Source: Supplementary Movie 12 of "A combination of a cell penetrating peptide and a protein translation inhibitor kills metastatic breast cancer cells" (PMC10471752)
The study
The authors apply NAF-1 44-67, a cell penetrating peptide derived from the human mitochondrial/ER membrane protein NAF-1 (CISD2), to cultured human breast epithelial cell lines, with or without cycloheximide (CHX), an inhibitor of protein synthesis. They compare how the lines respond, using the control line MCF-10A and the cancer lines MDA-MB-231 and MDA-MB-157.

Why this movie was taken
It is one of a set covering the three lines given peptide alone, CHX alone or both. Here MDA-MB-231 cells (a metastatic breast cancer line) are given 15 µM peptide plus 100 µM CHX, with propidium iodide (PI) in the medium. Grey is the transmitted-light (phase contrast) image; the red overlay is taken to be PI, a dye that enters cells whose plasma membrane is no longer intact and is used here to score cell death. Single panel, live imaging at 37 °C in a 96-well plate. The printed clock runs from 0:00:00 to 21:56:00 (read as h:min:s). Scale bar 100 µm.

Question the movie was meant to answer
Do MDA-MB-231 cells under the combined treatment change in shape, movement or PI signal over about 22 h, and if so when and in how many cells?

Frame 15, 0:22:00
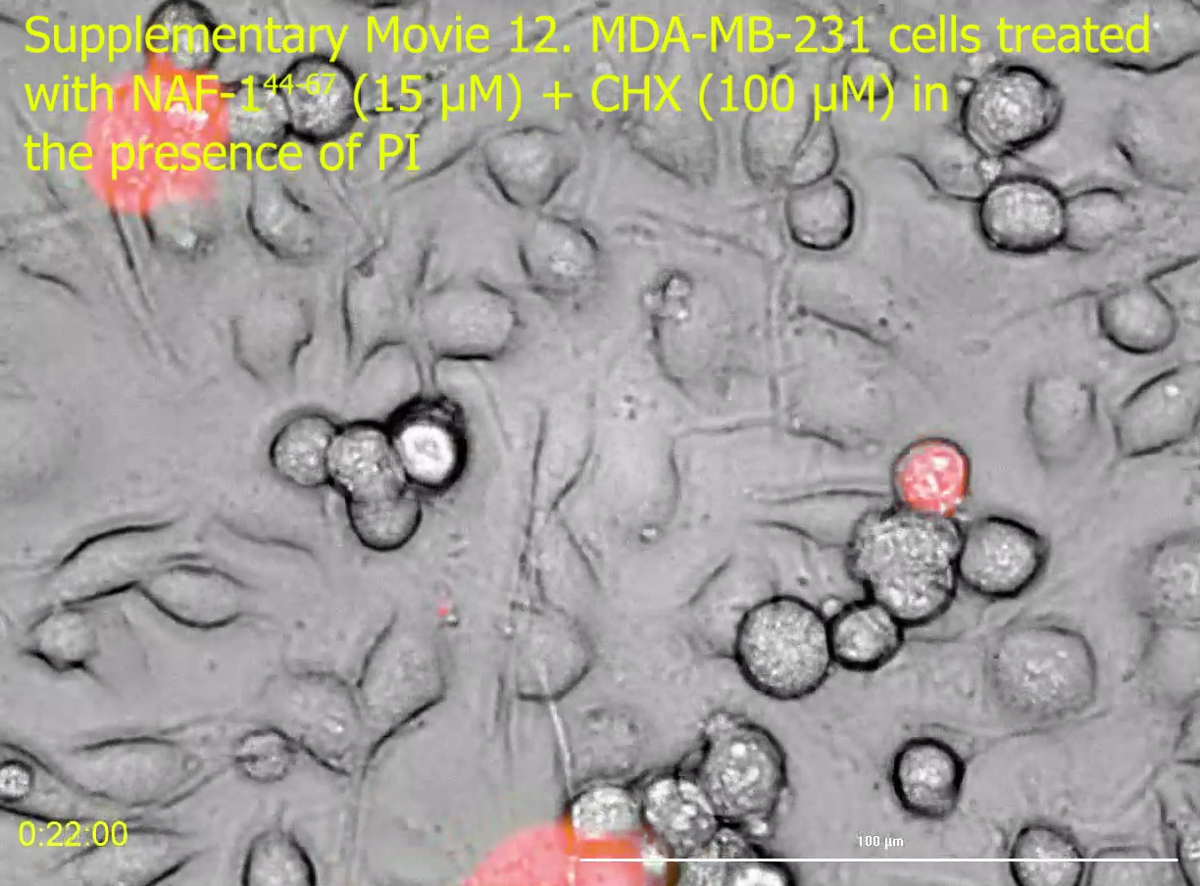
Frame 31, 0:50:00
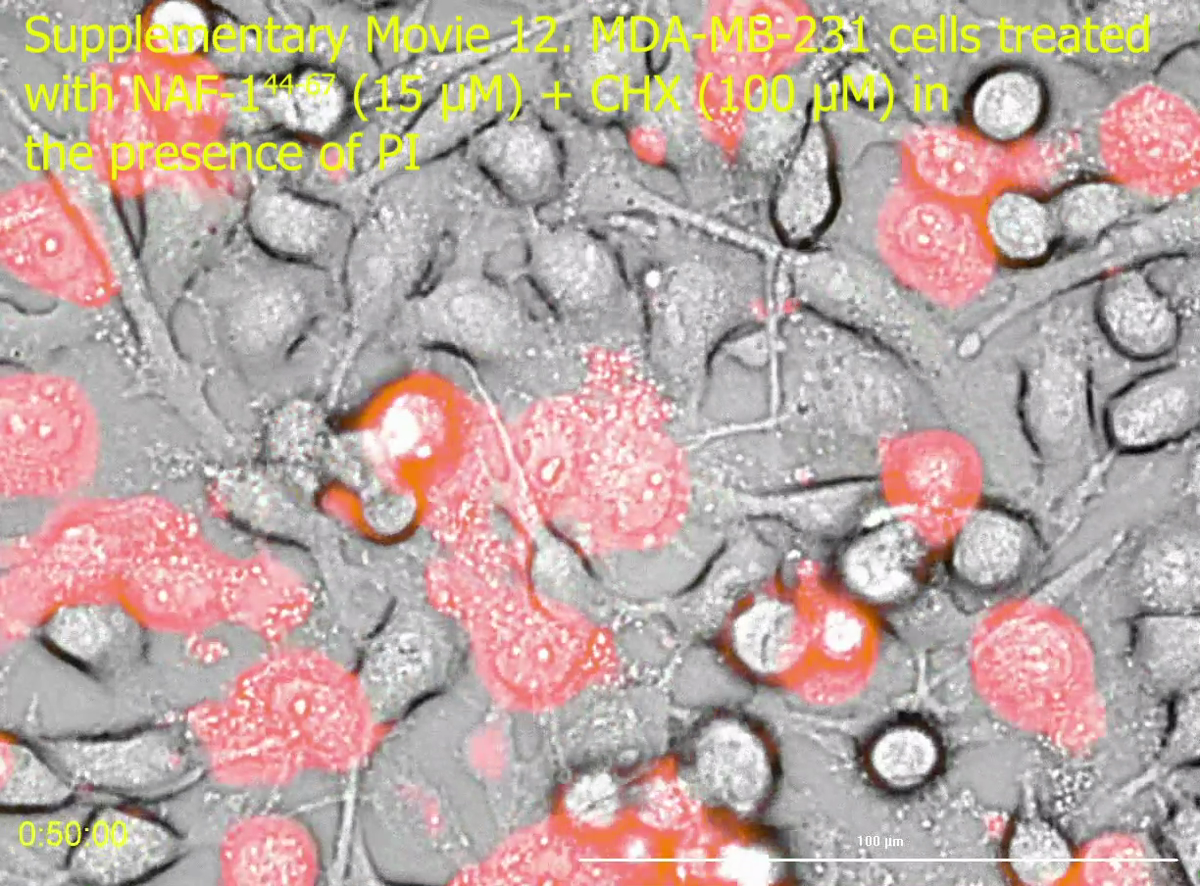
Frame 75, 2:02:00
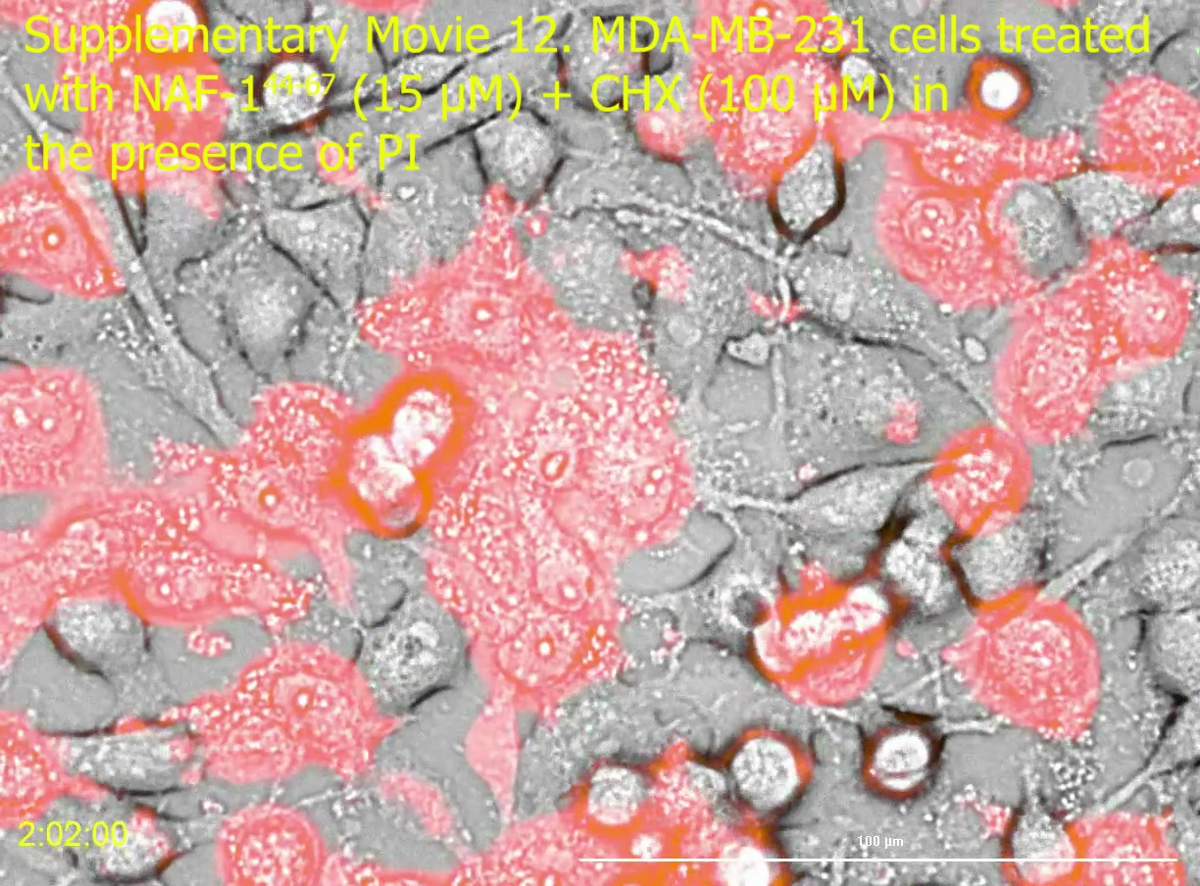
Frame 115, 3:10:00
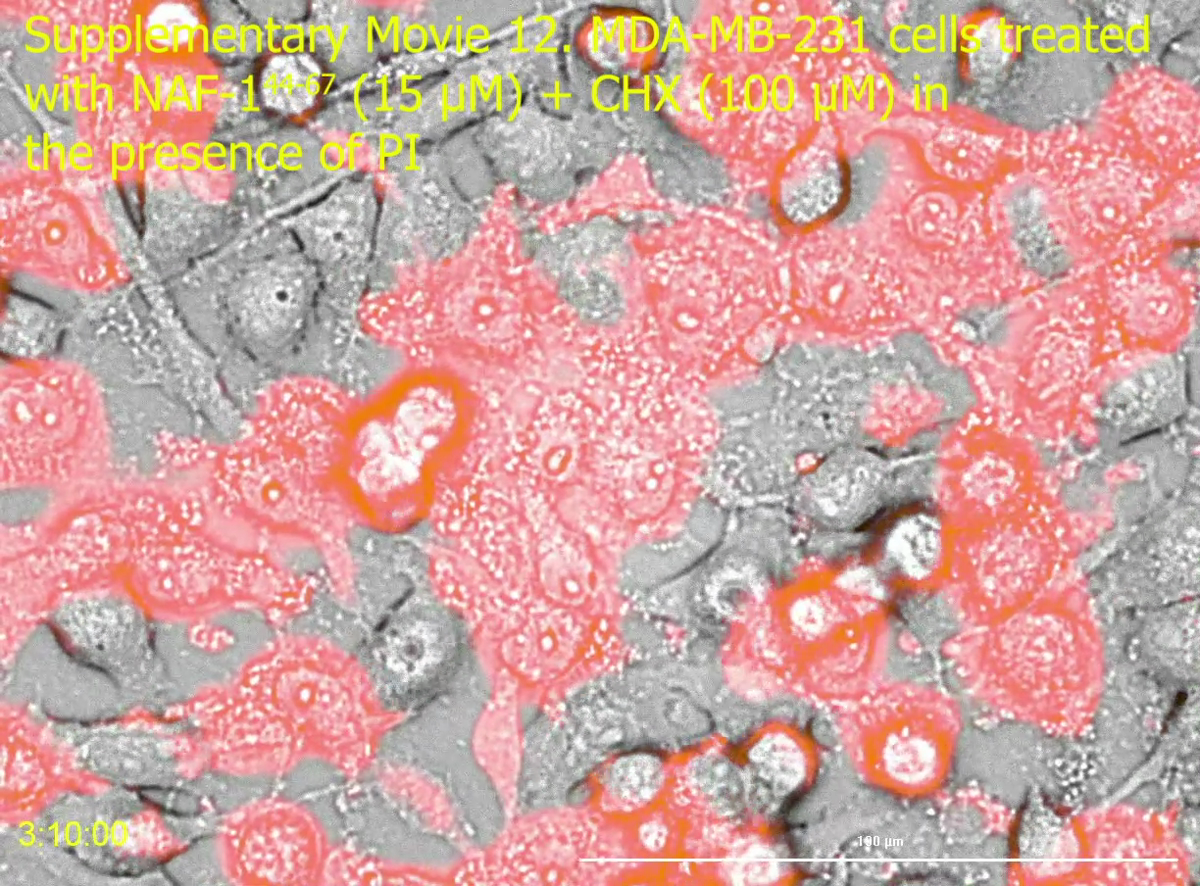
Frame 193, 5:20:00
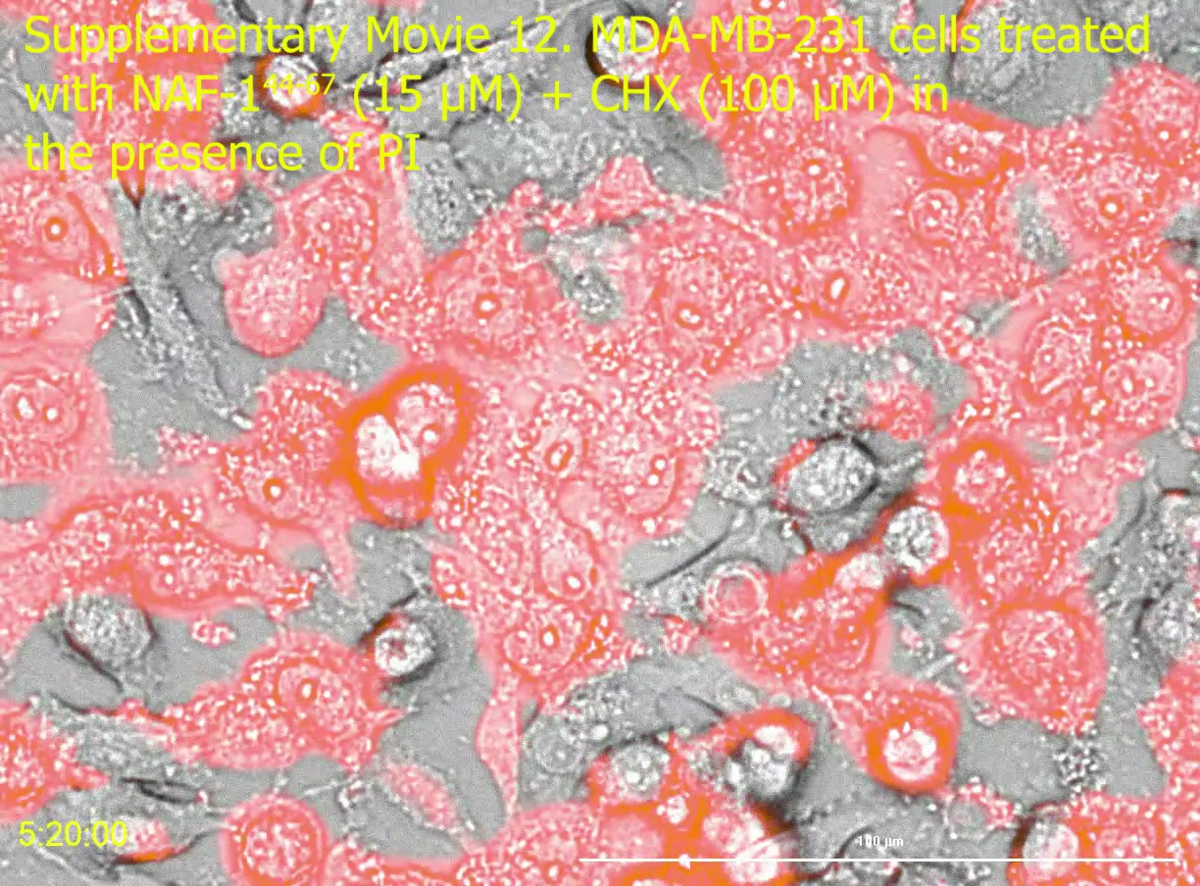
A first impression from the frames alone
The route to rupture changes with time: early cells leak while still spread, late cells contract first and then balloon. Seen: many cells that take up PI in the first hour become granular and leak while spread, and keep a granular footprint. Most cells that fail after about 4 h first round up or draw in, stay PI-negative for tens of minutes to hours, then broaden abruptly, often with a smooth bulge (near 11:48, 12:46, 14:34, 15:34). Known from the companion movie: CHX alone makes this line contract without PI entry. Inference: early deaths may be direct peptide damage, and late deaths may combine slow CHX-driven contraction with peptide-weakened membranes. Contraction could then be a CHX signature laid over peptide killing, not a stage of the peptide's own pathway. The early focus change makes the first hour's shapes less certain.

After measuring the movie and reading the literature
Rounding before bursting also happens without cycloheximide
Some late-dying breast cancer cells do round up before they burst and spread, but so do some early ones, and cells given the peptide without cycloheximide do it too, so the rounding is not a mark of cycloheximide.

Missing tests come first. Deciding whether the route changes with time needs blinded tracking of every cell, replicate wells and steady focus. Deciding cause needs inhibitors or pathway markers. None could be done here, and my own sample has biases.

The first reader proposed that early cells leak while spread, that late cells round up and then balloon, and that the rounding may be a cycloheximide signature.

The three named late cells behave as described, 3 of 3: round, PI-negative for about one to two and a half hours, then PI-positive and broad. Two were enlarging before PI appeared.

The strict contrast fails, but not cleanly. Of ten sampled early onsets, two drew in first, two were already round, four were still spread and two were unclear. Of ten late onsets, three were rounded, five flat or granular and two unclear. So both shapes occur at both times. However, the late ten cover only about 4.6 to 9.4 hours, and the picker listed one of the three named cells and did not display it. Adding those three gives 6 of 11 readable late cells rounded, against 2 of 8 early cells that drew in. This leans toward the first reader's shift, and I cannot exclude it. The clearest early counterexample, at the lower left, throws out a smooth bulge and its PI area grows from 44 to 399 um2 within about seven minutes, but its measured shrinkage beforehand was only 178 to 165 um2, during a focus change.

The cycloheximide reading fares worse. In the one MDA-MB-231 movie with peptide alone, spindle cells draw in within 18 to 58 minutes, before most take up PI. One traced cell halves its area and then spreads to about 295 um2 of PI. Four of ten late onsets there were round cells that broadened; three of ten were flat, and others filled slowly without clear ballooning. Cycloheximide alone gives at most mild compaction with almost no PI, and untreated wells also hold round cells. So rounding does not need cycloheximide in this line; a contribution to late rounding remains possible. In MDA-MB-157 the peptide alone gave no collective draw-in, so I claim nothing wider than MDA-MB-231.

What cycloheximide visibly changes is pace: 0.34 of the field is PI-positive at one hour against 0.002, one movie each, and Fig. 6B already plots this. Figure 5 and the others remain unopened. Shrinkage with permeabilisation is known for another lytic peptide in several lines including this one. What is left as new is a small descriptive sequence, so the score is low.

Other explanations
(1) CHX contraction laid over peptide killing: about 0.1 as main cause, about 0.3 as a contributor. For: 6 of 11 readable late against 2 of 8 early cells drew in or rounded; CHX shortens protrusions in this line (Fig. 7D). Against: the same shapes without CHX in Movie 10.
(2) Selection: cells left late are those already round or loosened, in a cleared field; about 0.3 as a contributor, untested.
(3) Two death programmes (direct lysis early, secondary necrosis late): about 0.15; not testable here because no pathway marker was imaged.
(4) Focus/display change in the first 30-50 min hiding early outlines: about 0.2 as a contributor; it cannot make the bulge or PI disc.

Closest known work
Nearest opened: PMC10471752 (source): same cells, peptide, CHX and PI; population PI curves, no shape sequence in the passages read. Next: PMC4979451 (opened by search words only): lytic peptide ABH3 on lines including MDA-MB-231, with PI staining and membrane shrinking by SEM; different peptide, no timed contraction-to-balloon sequence in those passages. Seen as abstracts or openings only: PMC3720895 (swelling and rupture after nsPEF), PMC6294780 (events before rupture in pyroptosis), PMC5216131 (secondary necrosis). Left as new: only the live order (draw-in, PI, broadening) in some MDA-MB-231 cells under this peptide, with and without CHX.

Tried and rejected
Per-pixel PI onset map: merges neighbours, and halos and footprints give false late onsets. Automatic event picking: listed 1 of 3 named late cells, so it misses round late cells; the display held only the earliest ten per list; some events lay under title text or at edges. Early-versus-late ballooning area rejected as unfair because PI+ neighbours mask or add area. Phase segmentation not tried; hand traces of four cells only. The draw-in of the second early cell, and early peptide-alone deaths as a sample, were not measured.

